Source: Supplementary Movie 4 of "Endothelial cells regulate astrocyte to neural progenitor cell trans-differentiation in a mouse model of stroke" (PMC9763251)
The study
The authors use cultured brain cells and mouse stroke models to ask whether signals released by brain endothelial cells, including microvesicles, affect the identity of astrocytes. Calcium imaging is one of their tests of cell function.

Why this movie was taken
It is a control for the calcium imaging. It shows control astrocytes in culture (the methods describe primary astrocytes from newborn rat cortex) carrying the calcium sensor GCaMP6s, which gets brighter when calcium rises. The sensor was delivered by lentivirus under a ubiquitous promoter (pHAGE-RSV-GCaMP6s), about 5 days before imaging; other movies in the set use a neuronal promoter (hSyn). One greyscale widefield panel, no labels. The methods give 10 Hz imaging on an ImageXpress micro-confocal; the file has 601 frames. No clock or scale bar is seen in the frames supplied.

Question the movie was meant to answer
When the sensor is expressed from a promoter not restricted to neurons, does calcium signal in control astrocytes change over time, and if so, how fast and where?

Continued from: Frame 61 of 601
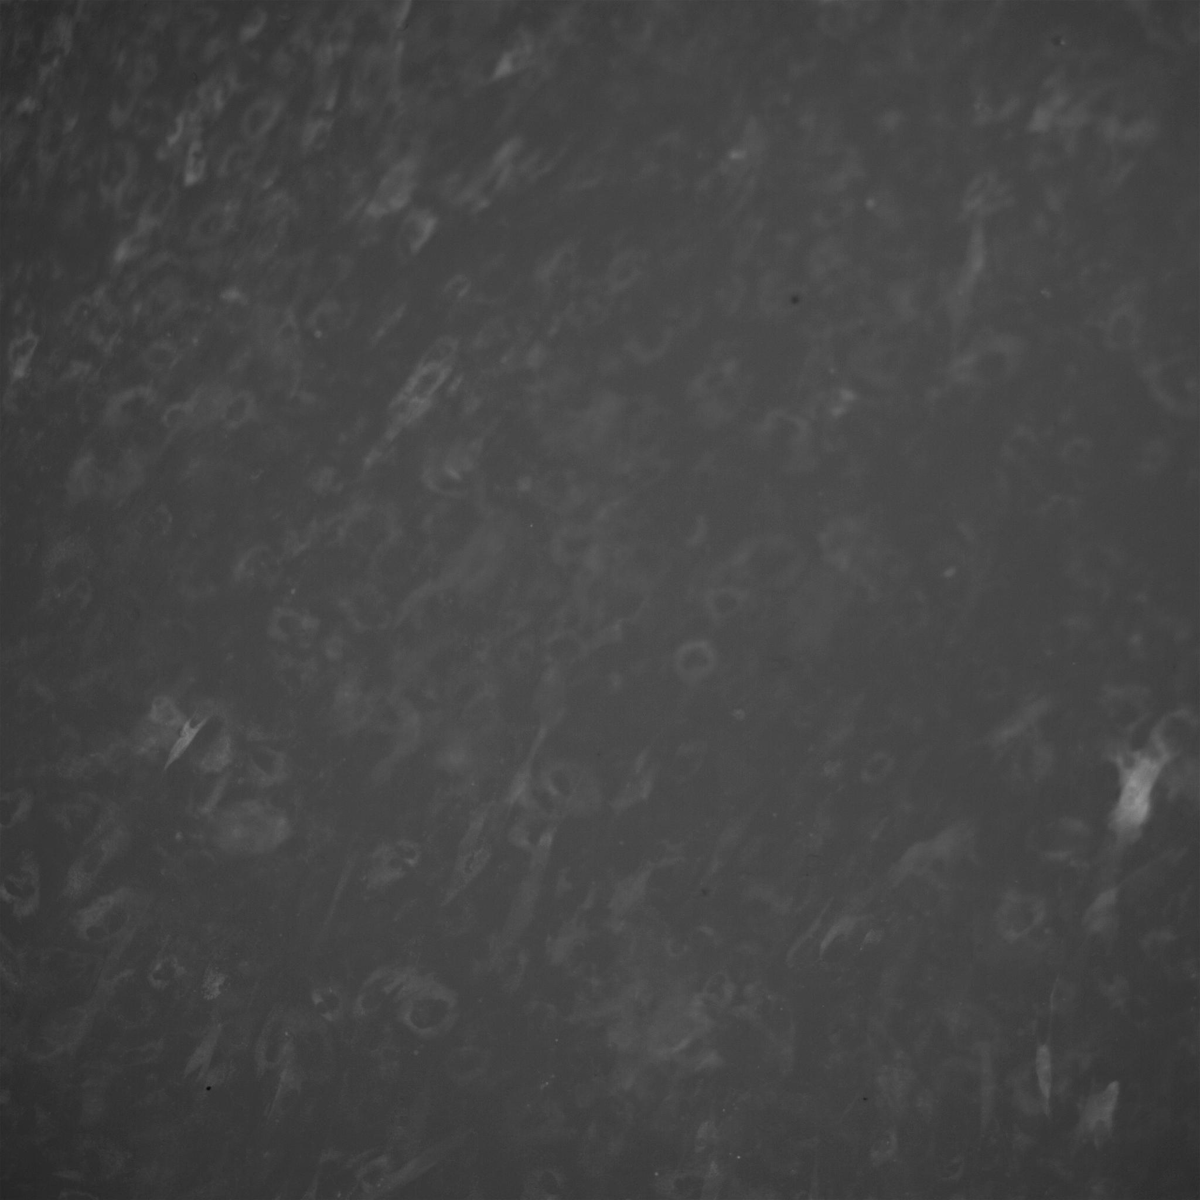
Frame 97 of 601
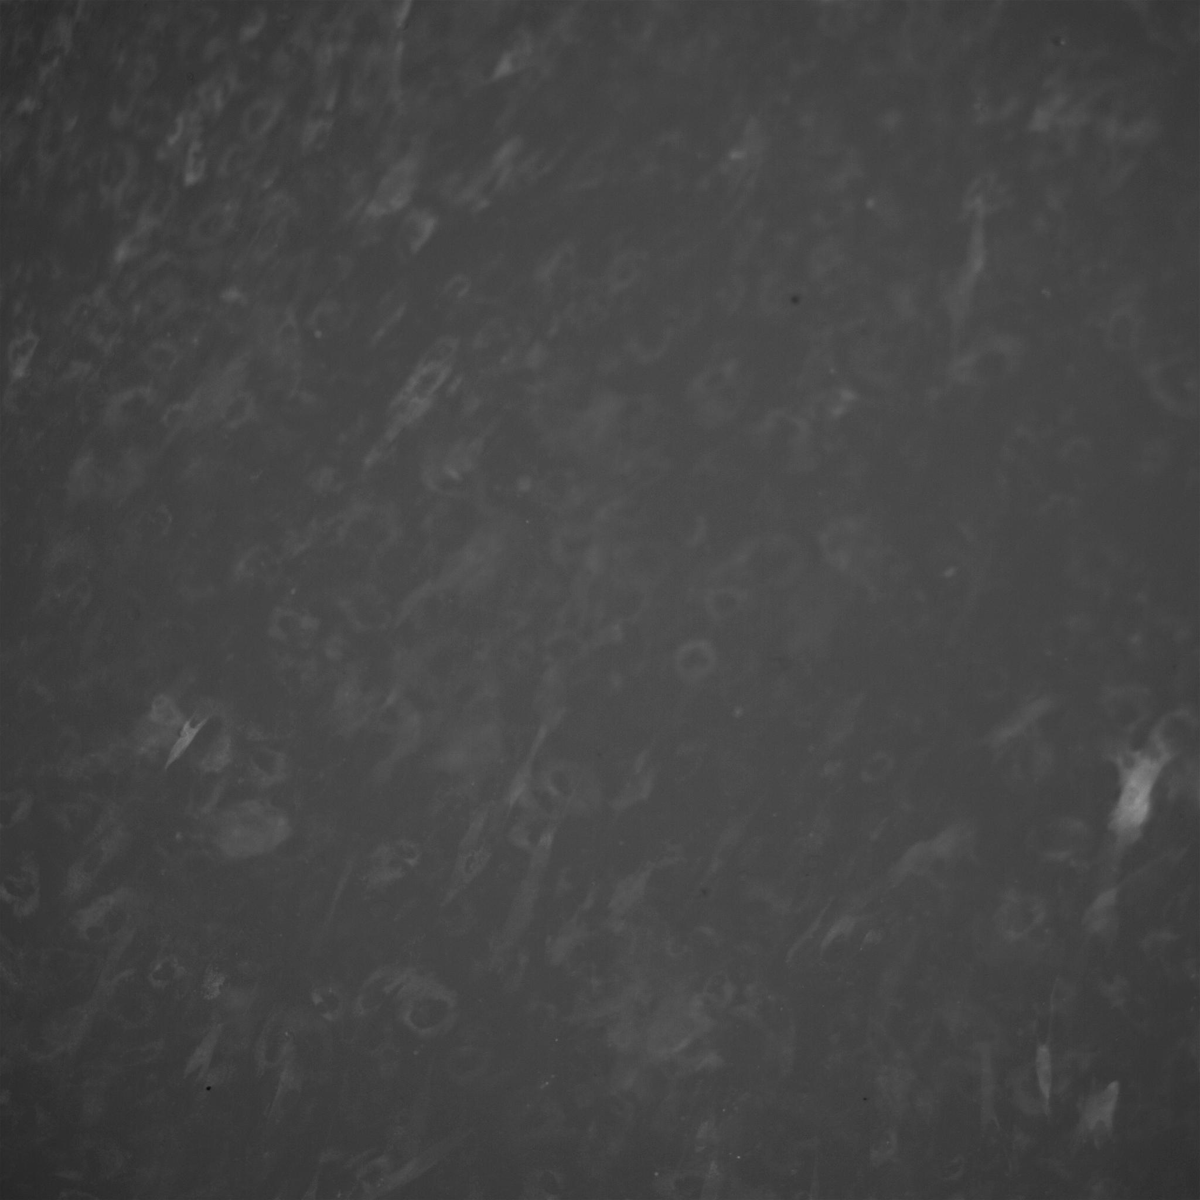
The three broad astrocytes reach their calcium peaks in this stretch and begin to level off or fall. The second flat cell fills last: its remaining side brightens, completing spread across the cell over probably two to four seconds from its first glow. The oval cell peaks and starts a slow decline. The mid-layer flat cell's bright spot gives way to a broader, even glow around a nucleus, which looks like calcium spreading out from its starting point, though the broader area could be an adjoining cell.

A small pointed cell nearer the centre just starts to brighten at its tip. The branched cell is splitting further: the end away from its fork gains signal while its body loses a small fraction, less than the ring-like cells do. The body's loss could therefore be bleaching alone, but the gain at the far end probably reports calcium. No front crosses the quiet cells between active ones.

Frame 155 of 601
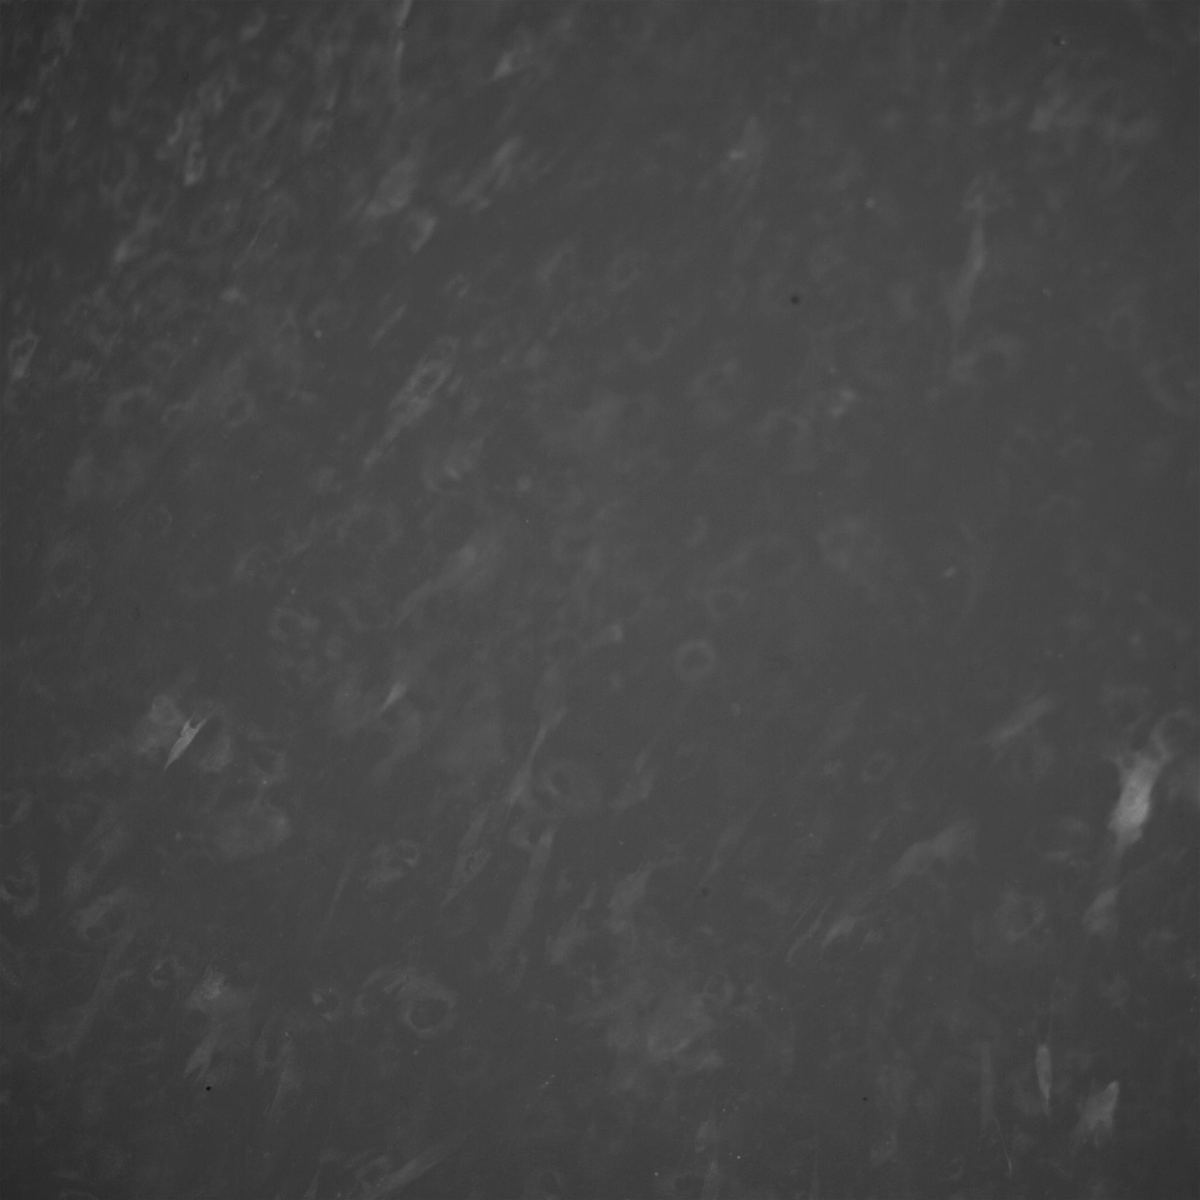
Calcium clearance begins in the first group of astrocytes while other cells start new rises. The oval cell holds most of its GCaMP6s signal at first, then loses over half of its rise by the end, probably over two to four seconds; the second broad cell and the mid-layer flat cell fade more slowly. This fits pumps returning calcium to the endoplasmic reticulum or exporting it, with the sensor's slow release of calcium perhaps prolonging the fade. Meanwhile a cell near the margin on the oval cell's side brightens within probably one to two seconds, and the pointed cell nearer the centre keeps brightening from its tip. Opposite changes in separate cells rule out illumination as the main cause.

The branched cell's far end still gains signal while its body now loses a larger fraction than the ring-like cells. Falling calcium in the body probably adds to bleaching. No wave links these cells.

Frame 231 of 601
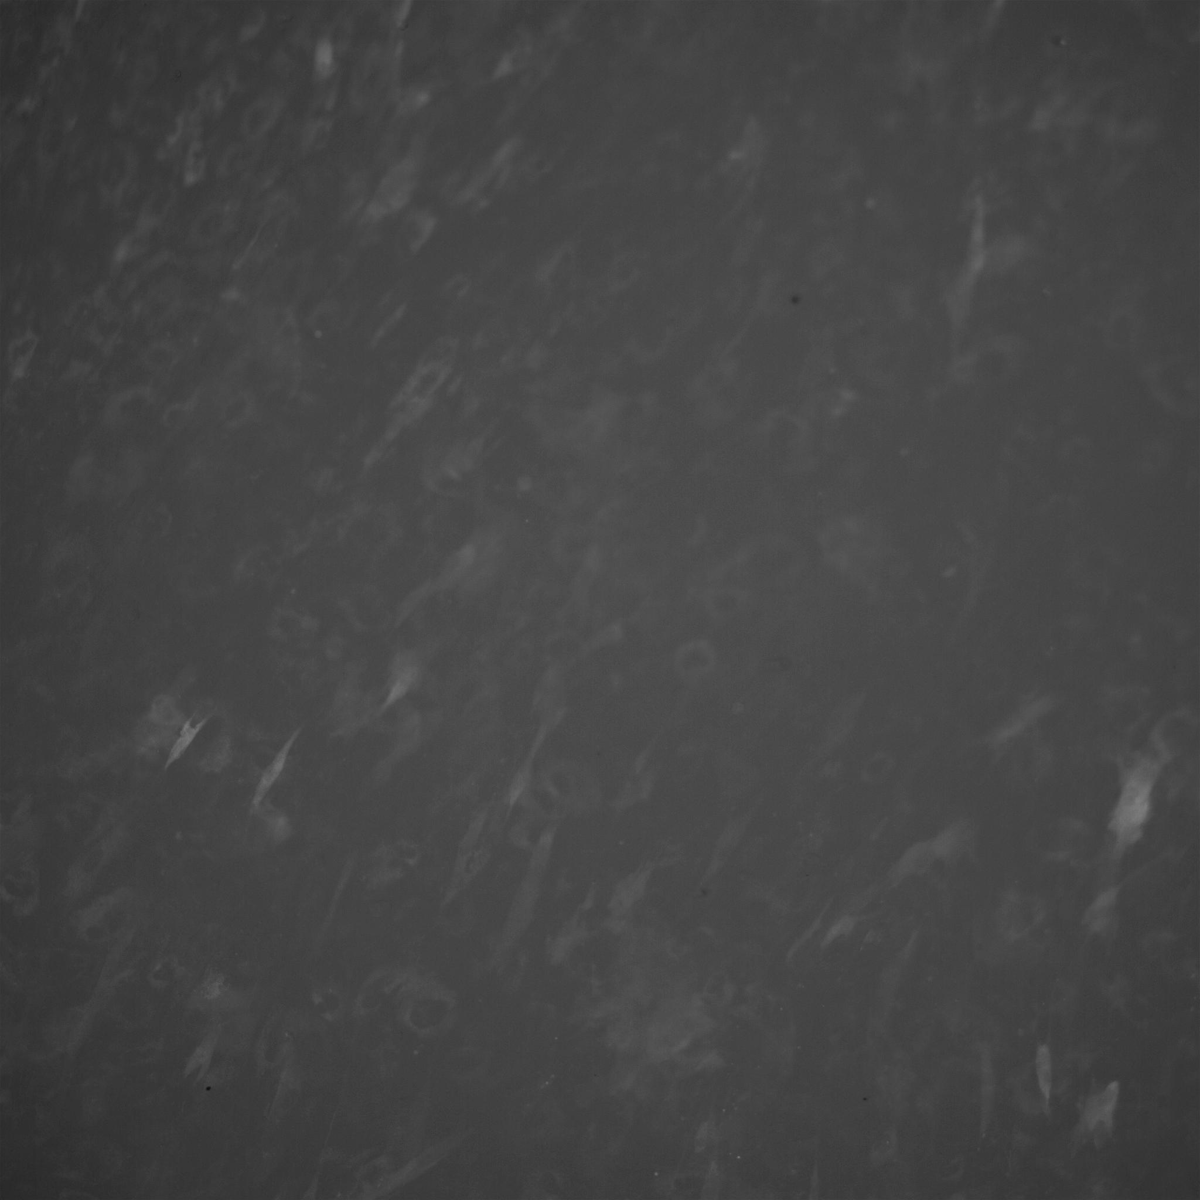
At least four astrocytes now raise their calcium, each on its own schedule, so the control culture stays spontaneously active. The clearest is a spindle-shaped cell that was barely visible at first. GCaMP6s brightens at one end of its body, then along the body into the opposite process over probably two to five seconds, and stays high. That directional spread in a cell that does not move fits store release recruiting neighbouring IP3 receptors, though calcium entry is also possible. A rounded structure at its starting end brightens later; it may be a coupled neighbour or part of the same cell.

The pointed cell noted earlier now fills from its tip into a wider body, much more slowly than the spindle. A slender, forked cell farther away brightens late, after the broad cell beside it, and another appears only at the end, so its course is unknown. No wave crosses the intervening layer, which argues against a common trigger.

The branched cell's body loses over a quarter of its signal, against about a sixth in the ring-like cells, so clearance probably adds to bleaching.

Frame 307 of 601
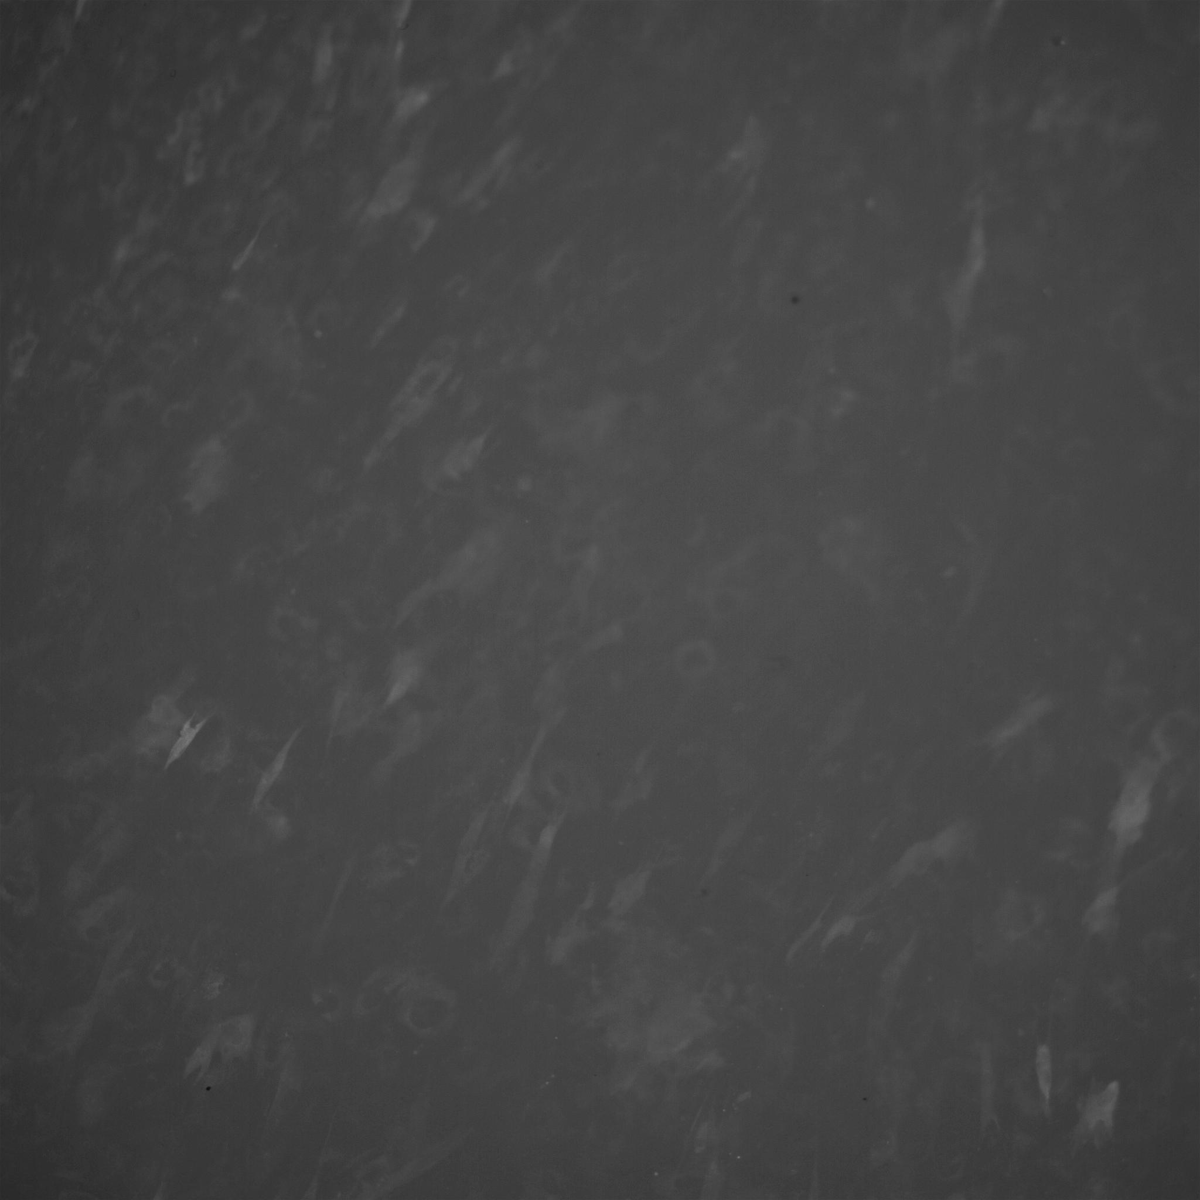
Calcium is now falling in some astrocytes while it rises in others, so each cell runs its own cycle of release and clearance. The spindle-shaped cell whose rise spread along its body in the last stretch fades in place and has lost about half of its rise by the end, over probably four to eight seconds. This fits SERCA and plasma-membrane pumps clearing calcium once release wanes. A compact spindle cell nearby stays bright, while a broad cell elsewhere in the layer brightens late, over probably one or two seconds, and holds. Another slender cell far from them fills gradually from a bright spot along its length, showing again that release can advance slowly within one cell.

The branched cell loses nearly half of its body signal, against little more than a tenth in the ring-like cells, and its far end now falls as well. Bleaching alone should dim both by similar fractions and should slow with time, so the branched cell is probably coming down from a prolonged calcium rise, though it may still carry extra sensor.

No wave links these cells. The scattered timing suggests local triggers, such as spontaneous IP3 production, though the movie cannot show the source.

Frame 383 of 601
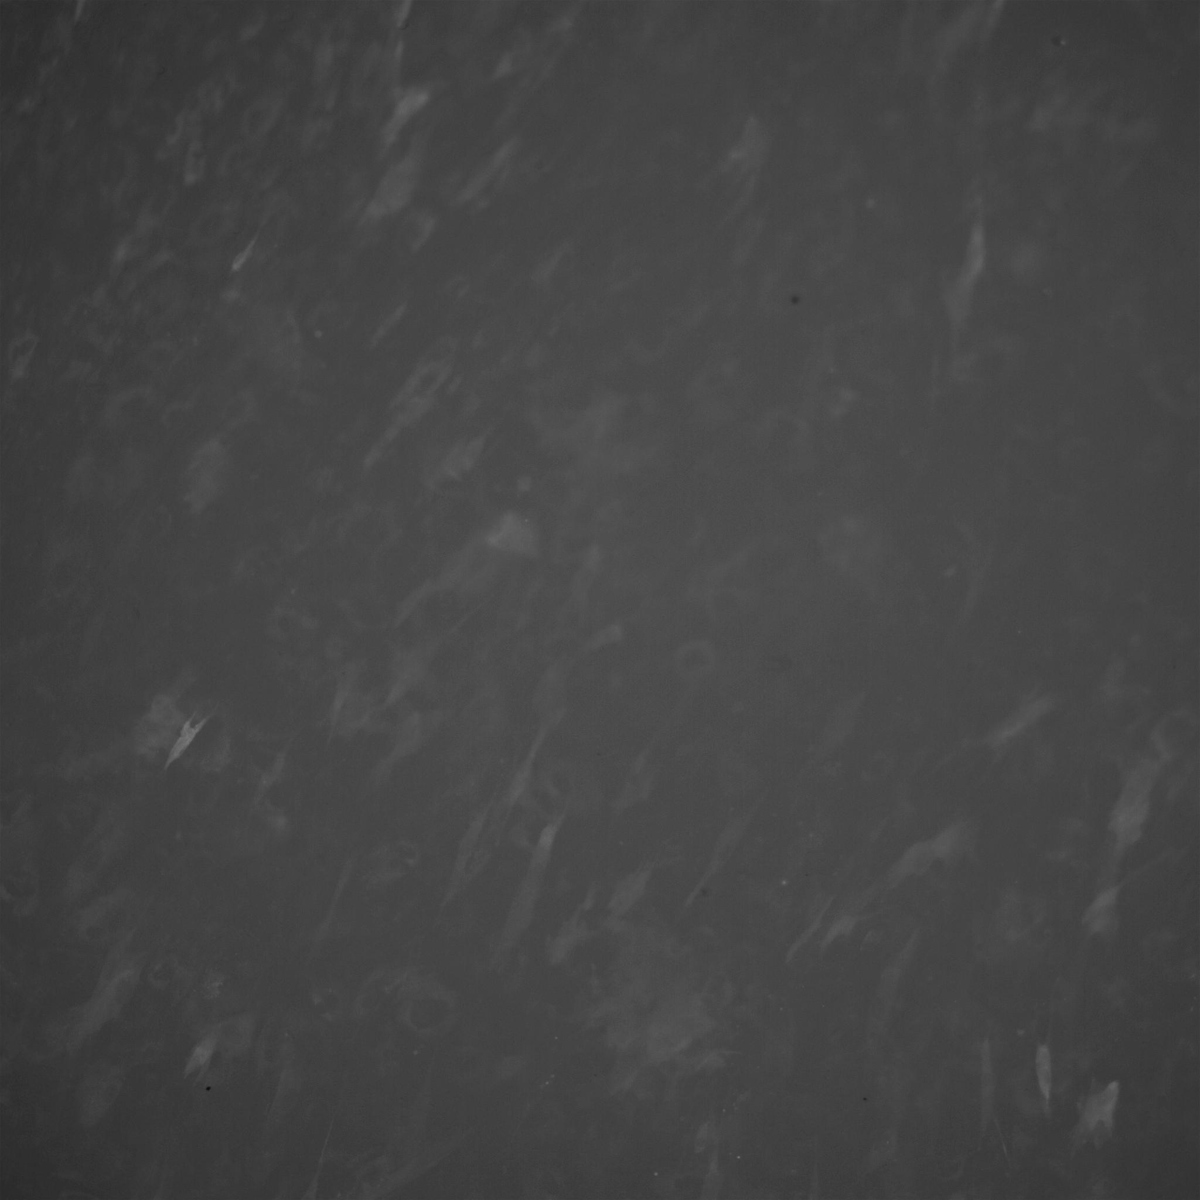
Calcium clearance now dominates in several astrocytes, while others start new rises. Two spindle-shaped cells near the compact bright spindle lose GCaMP6s signal progressively over probably four to eight seconds. One of them, whose rise earlier spread from its body into its process, almost merges with the layer by the end and so nears the end of its transient. The compact spindle stays bright beside them, so a shared loss of light or focus cannot easily explain the fades.

A small, broad cell nearer the centre of the layer stays dim until the last moments, then brightens within probably one to two seconds. This fast onset against slow recovery fits regenerative store release, in which calcium helps open more IP3 receptors, followed by slower pumping, though the sensor's own slow decay exaggerates the contrast. Its neighbours do not follow.

The branched cell dims further, then levels off before the end, while the ring-like cells keep fading slowly. A fall that stops at a floor is what a return to resting calcium would produce, strengthening the case that it began the movie at elevated calcium.

